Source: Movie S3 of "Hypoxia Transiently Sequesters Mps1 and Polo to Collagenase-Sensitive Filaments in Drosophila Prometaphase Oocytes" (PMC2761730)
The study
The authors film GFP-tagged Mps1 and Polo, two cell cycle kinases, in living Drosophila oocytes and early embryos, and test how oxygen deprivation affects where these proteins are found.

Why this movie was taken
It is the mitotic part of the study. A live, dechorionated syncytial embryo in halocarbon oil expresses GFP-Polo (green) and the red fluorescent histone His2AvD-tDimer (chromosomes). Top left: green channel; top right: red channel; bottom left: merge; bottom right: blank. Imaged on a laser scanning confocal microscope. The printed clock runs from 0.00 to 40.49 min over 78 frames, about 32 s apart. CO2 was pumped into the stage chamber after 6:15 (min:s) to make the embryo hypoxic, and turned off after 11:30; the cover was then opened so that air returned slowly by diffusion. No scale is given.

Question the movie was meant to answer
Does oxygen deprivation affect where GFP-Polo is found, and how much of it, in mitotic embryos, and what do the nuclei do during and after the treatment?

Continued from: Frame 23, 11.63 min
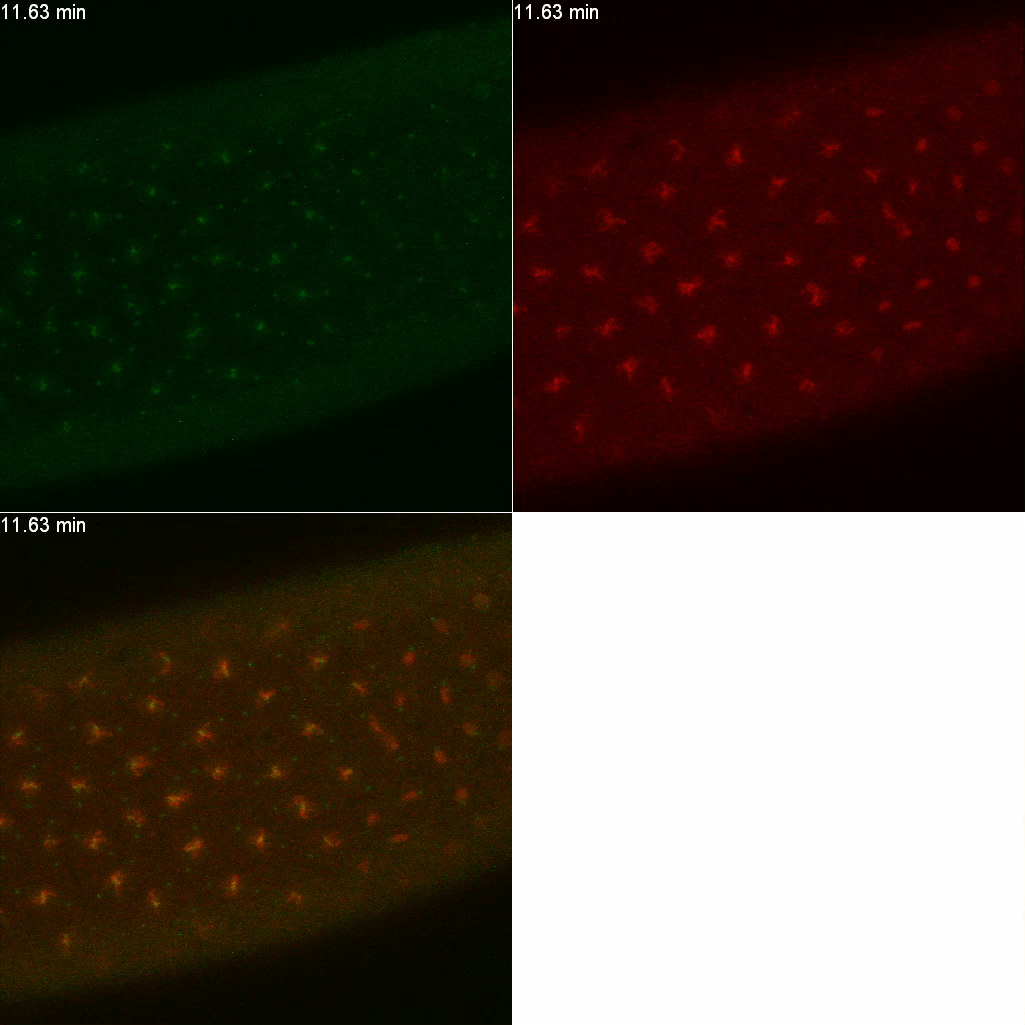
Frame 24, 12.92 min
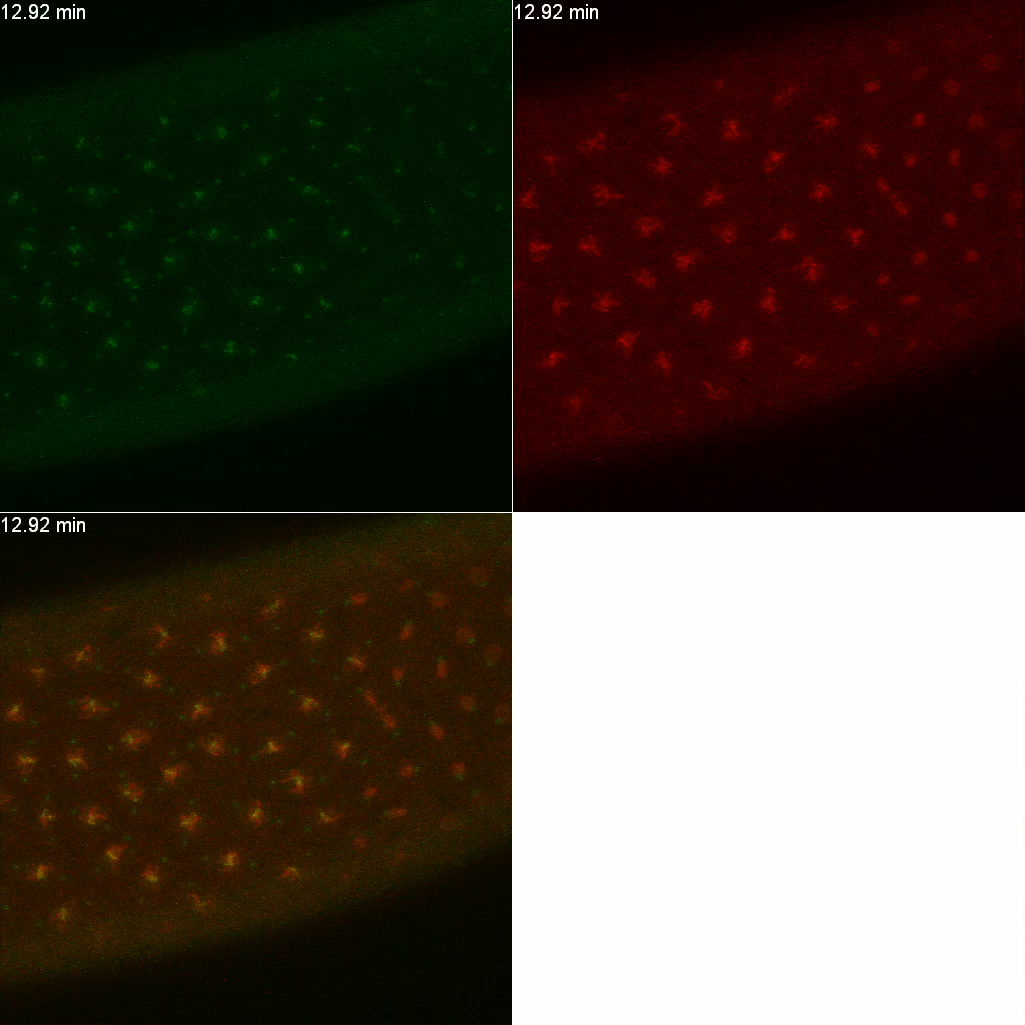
The embryo remains arrested almost a minute and a half after the CO2 was turned off. Oxygen is probably still too low to restore ATP, or respiration has recovered but the spindles and checkpoint have not. Nucleus by nucleus, the chromosomes keep their star- and X-shaped figures, with arms perhaps slightly looser and more frayed. No metaphase plate forms and no new anaphase starts. The stretched nucleus at the front still has two lobes joined by a thin strand, and the daughters beyond it stay small and condensed, so exit is stalled there too.

GFP-Polo keeps gathering on the arrested chromosomes. Its spots are now the brightest so far, about half as bright again as at 8.25 min, while His2AvD has dimmed by about a quarter, so focus alone cannot explain the gain. The spots lie toward the middle of many chromosome masses, with arms projecting beyond them, which fits clustered kinetochores better than general chromatin binding. Paired polar puncta remain, still as far apart as under CO2, so the spindles have not collapsed, although no fusiform haze has returned. Nuclei near the embryo's edges reappear in both channels, so a focus shift probably caused the earlier dimming.

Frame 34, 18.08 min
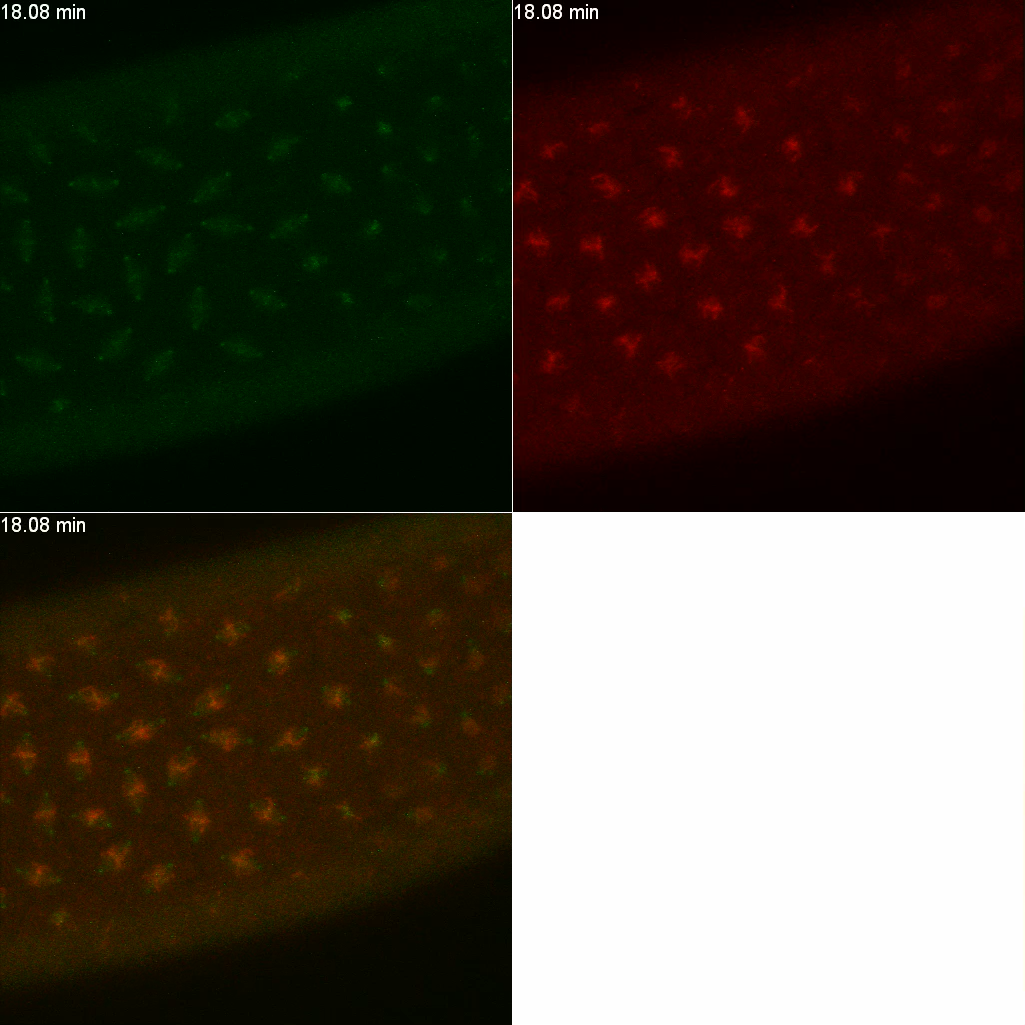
The embryo is recovering its spindles before it resumes chromosome segregation. GFP-Polo stays in spots over the arrested chromosomes until about 15.5 min, roughly four minutes after the CO2 went off. Meanwhile the polar puncta draw in, shortening the pole-to-pole distance by about a quarter, so the weakened spindles seem to collapse only now. By about 16.5 min fusiform Polo haze appears between the poles, filling most spindles by now as they lengthen again. Returning oxygen has probably restored enough ATP for spindle assembly and Polo binding.

As spindle signal rises, the chromosomal spots fall to about half their peak, so Polo appears to leave kinetochores, perhaps as attachments recover. Undivided nuclei nearest the front lag, keeping compact spots without full spindles, so recovery does not follow the original wave, perhaps because oxygen returns unevenly.

The daughters at the front do not recover as interphase nuclei. The slowly stretching nucleus separates into two masses, and in several daughters Polo spreads from one edge punctum over chromatin that turns irregular, as if they were being drawn back into a mitotic state. Most undivided masses look broader, some with a bar, but without tight plates or anaphase.

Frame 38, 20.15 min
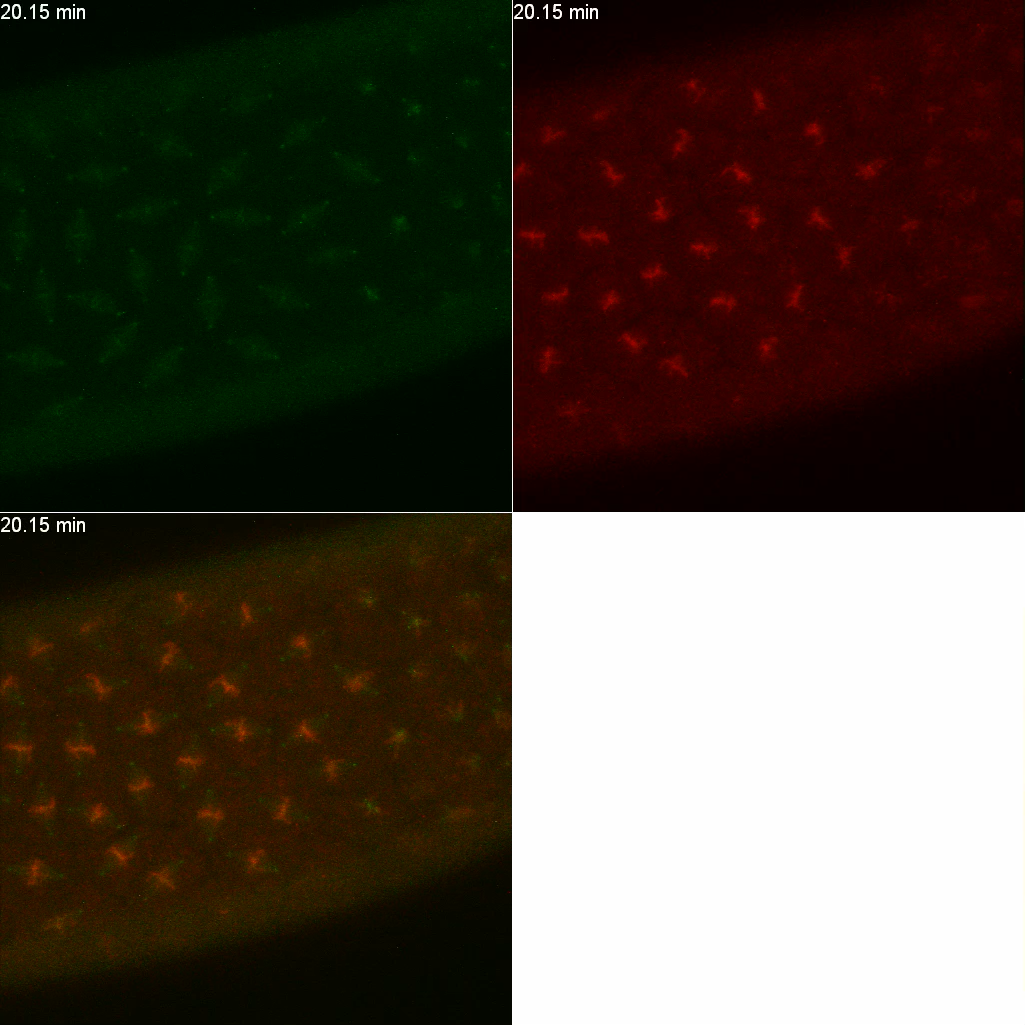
The nuclei are now congressing their chromosomes on the rebuilt spindles, about eight and a half minutes after the CO2 went off. Over two minutes, many broad masses narrow into bars across the spindle, the clearest appearing by about 19.1 min, although arms still project from most. Motors and dynamic microtubules have probably regained enough ATP to align chromosomes. No sisters separate, so APC/C is probably still restrained while the last kinetochores attach.

GFP-Polo fits this sequence: the distance between polar puncta grows by nearly a third, to slightly more than during the arrest, and the chromosomal spots fade further into spindle signal. Kinetochores may be shedding Polo as they attach.

Recovery is also spreading toward the stalled front. At least two nuclei that had compact Polo spots now have spindles, so for these the block was only a delay, perhaps from uneven reoxygenation. The undivided nuclei nearest the front keep bright spots over star-like chromatin, and their fate is open. The daughters of the front's anaphases have become ragged and faint, and at least one has Polo puncta on two sides. They seem to have skipped interphase and returned toward mitosis, probably because Cdk1 activity recovered before they completed exit, though focus also weakens their signal.

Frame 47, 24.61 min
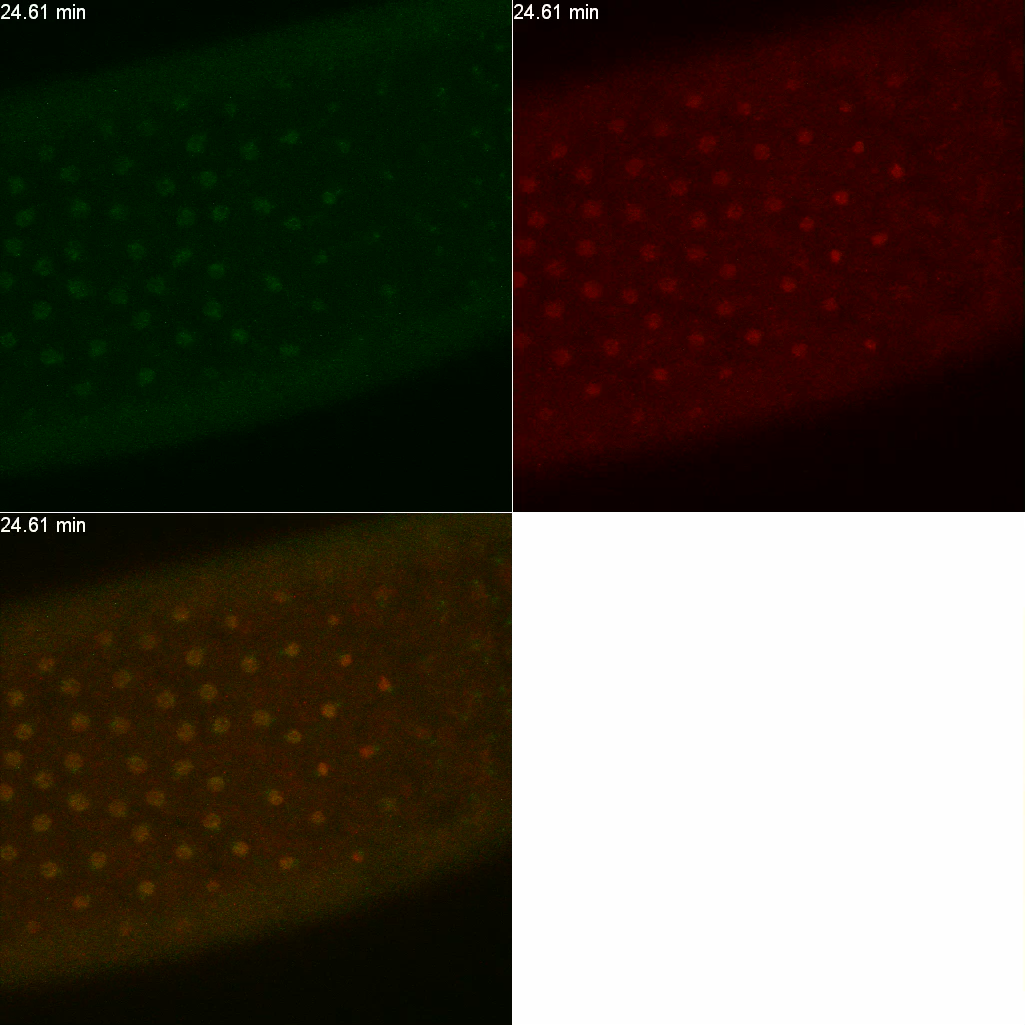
The embryo has escaped its arrest: APC/C and separase have evidently become active again, and most nuclei complete mitosis. Chromosomes stay as bars until about 21.5 min, with arms drawn in. Within the next minute, roughly eleven minutes after the CO2 went off, most sisters part. This abrupt release after slow alignment fits a satisfied spindle checkpoint, though no checkpoint protein is imaged.

The exit wave now runs opposite to the original. Nuclei far from the stalled front split first, while those nearer it are still stretching at about 22.5 min and remain small and condensed now. Exit thus follows the order of spindle recovery. At least one faint, star-like figure near the front still looks undivided, and the ragged front daughters fade into scattered Polo puncta and faint chromatin without a visible division.

GFP-Polo repeats its normoxic sequence, lining long anaphase spindles, concentrating over daughter chromatin by about 23.6 min, then spreading through swelling nuclei as His2AvD grows paler. Hypoxia's effects on Polo and the cycle are therefore largely reversible, but visibly so only in nuclei that arrested before anaphase.

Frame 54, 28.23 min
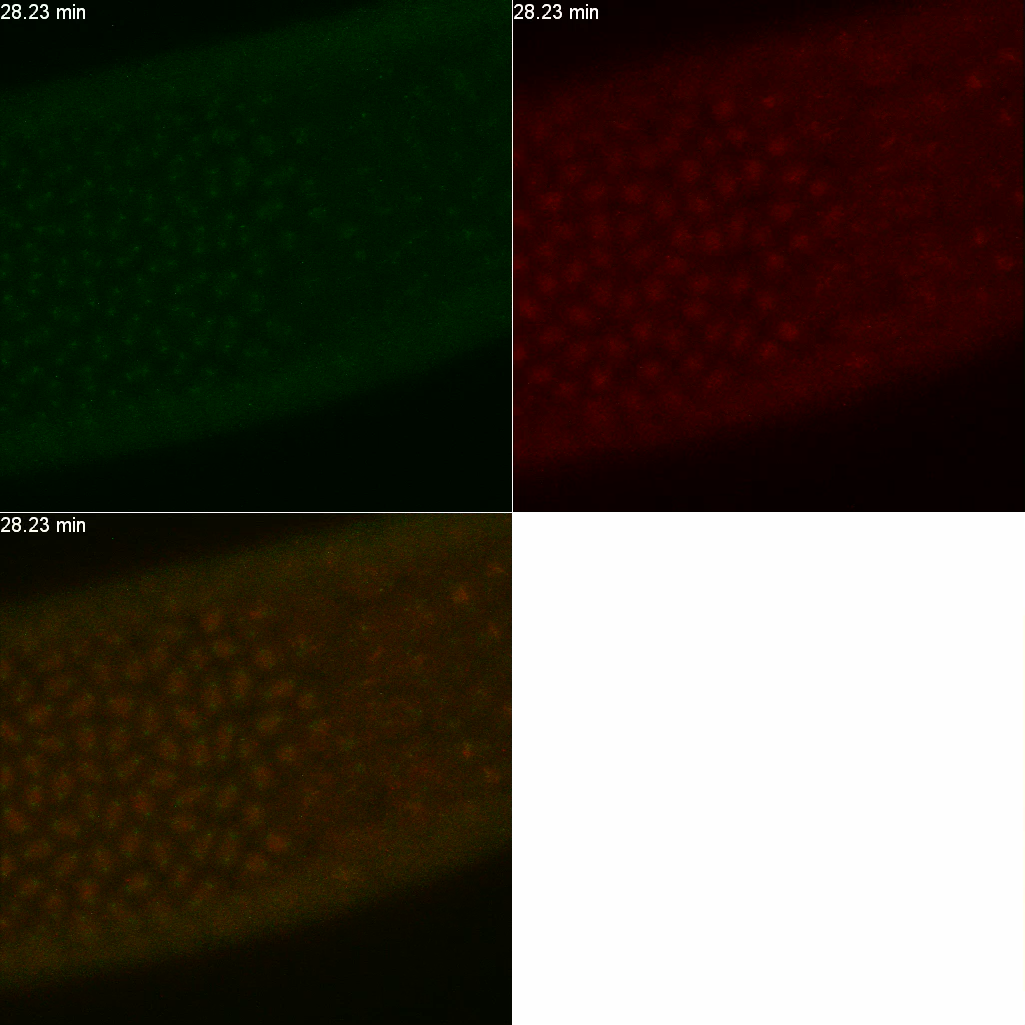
The recovered daughters have gone into interphase, so after hypoxia the embryo completes mitotic exit and also rebuilds nuclei. His2AvD spreads and pales as the nuclei swell, consistent with chromatin decondensing inside importing nuclei, probably with DNA replication under way. The small, condensed nuclei that split last swell too by about 26.7 min, keeping the reversed order of recovery. The nuclei also draw closer together as the nuclear layer contracts and shifts away from the old front.

GFP-Polo repeats its normoxic change: its diffuse nuclear signal weakens and small puncta come to dominate, many at opposite edges of nuclei that are now oval. These are probably separated centrosomes preparing the next spindle, and their microtubules may be drawing out the nuclei.

No plates have formed over five and a half minutes after most sisters parted. In air the same step took about six minutes, so no delay can be claimed yet. Beyond the recovered nuclei, toward the old front, scattered Polo puncta accompany faint, irregular chromatin, where the stalled daughters were last seen; whether those nuclei are damaged, delayed or out of focus is unclear.

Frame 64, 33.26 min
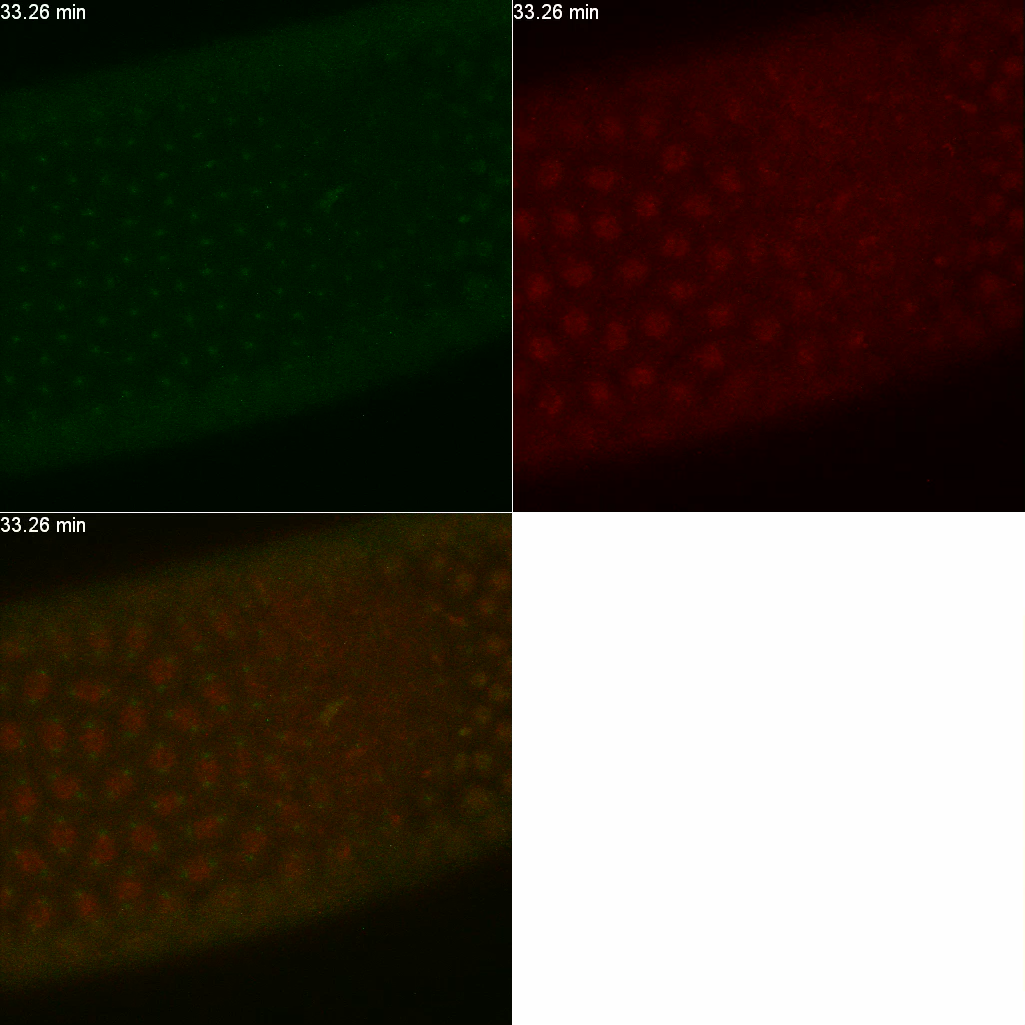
The recovered nuclei stay in interphase and keep growing instead of re-entering mitosis. They swell and round up, most noticeably after about 31 min, and their His2AvD signal becomes coarsely mottled, perhaps the first condensation of prophase. No plates form more than ten minutes after most sisters parted, against about six in air, so a slowed cycle is now clear. Incomplete replication or slow cyclin B-Cdk1 activation could cause this, besides normal lengthening.

GFP-Polo remains in discrete puncta flanking these nuclei, often as opposed pairs, without spindle haze, as expected of separated centrosomes before spindle assembly. From about 30 min the nuclear layer expands, and neighbours move apart, each keeping its pair of puncta. Spreading explains most of the fall in number in view, though loss of some nuclei cannot be excluded.

At the far end, beyond a zone with few distinct nuclei, other nuclei divide. Condensed figures stretch at about 30 min, sisters part along long Polo-lined spindles by 30.7, and small round daughters filled with Polo follow by 32. That region is thus in mitosis while the recovered nuclei are in interphase, so the syncytium has lost its common phase. A streak positive for both markers in the sparse zone may be an abnormal mitotic figure.

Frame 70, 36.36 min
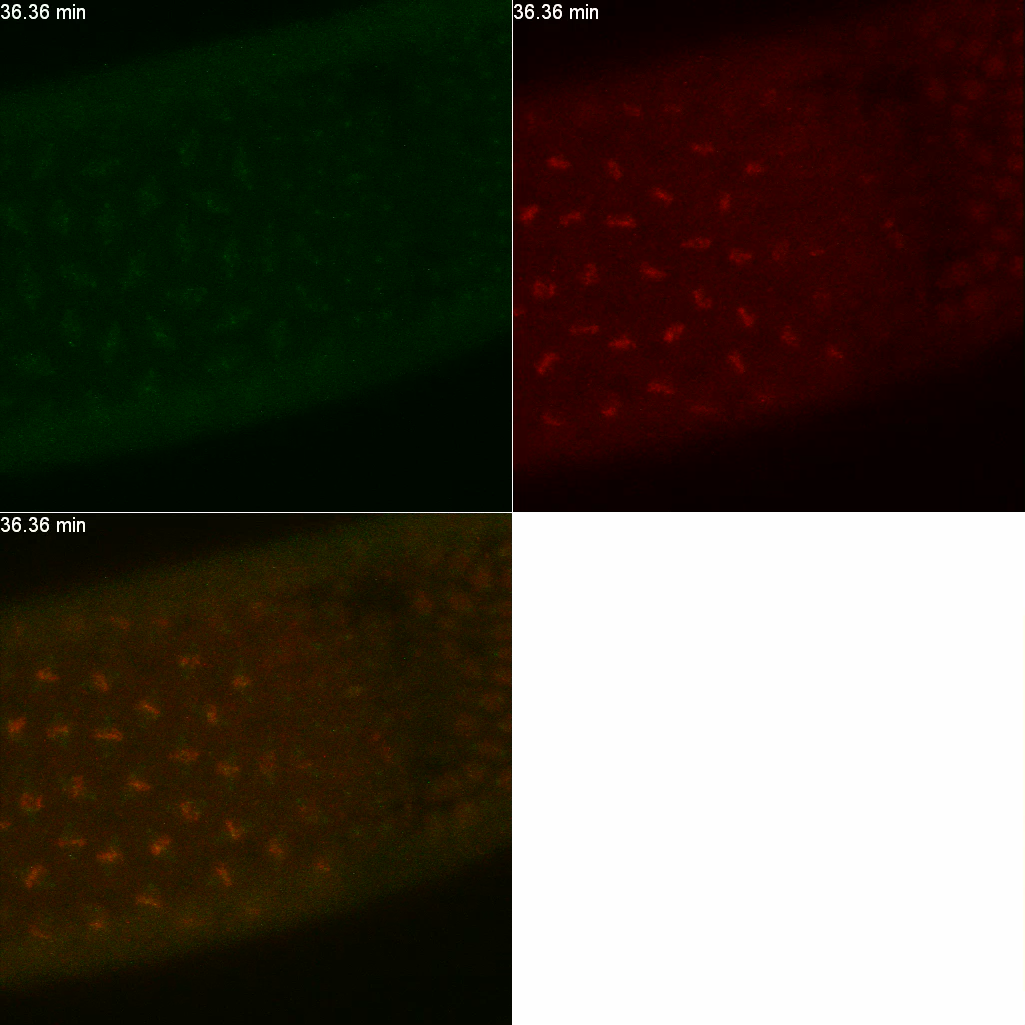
The recovered nuclei have re-entered mitosis, so the embryo can start a full new division after hypoxic arrest. The mottled nuclei shrink and condense, becoming compact by about 35.3 min and mostly bars or plates now. This supports reading the mottling as early prophase. Plates come nearly fourteen minutes after most sisters parted, against about six in air. Yet alignment takes only about a minute, so the delay lies mainly in interphase, probably through slow Cdk1 activation or replication, plus normal lengthening; S phase lengthens over nuclear cycles 11 to 13 in untreated embryos (PMC10898259).

GFP-Polo stays in flanking puncta until condensation is well advanced, then fills fusiform spindles from about 35.8 min, as in air. Its mitotic recruitment has therefore recovered.

Entry is nearly synchronous here, with a few fainter, less aligned figures nearest the sparse zone. Beyond it, the far-end nuclei, which divided about five minutes ago, stay round and grow larger, consistent with interphase. The embryo thus still holds two regions out of phase, probably a legacy of uneven arrest and recovery. The possible abnormal figure fades without dividing, or drifts out of focus.

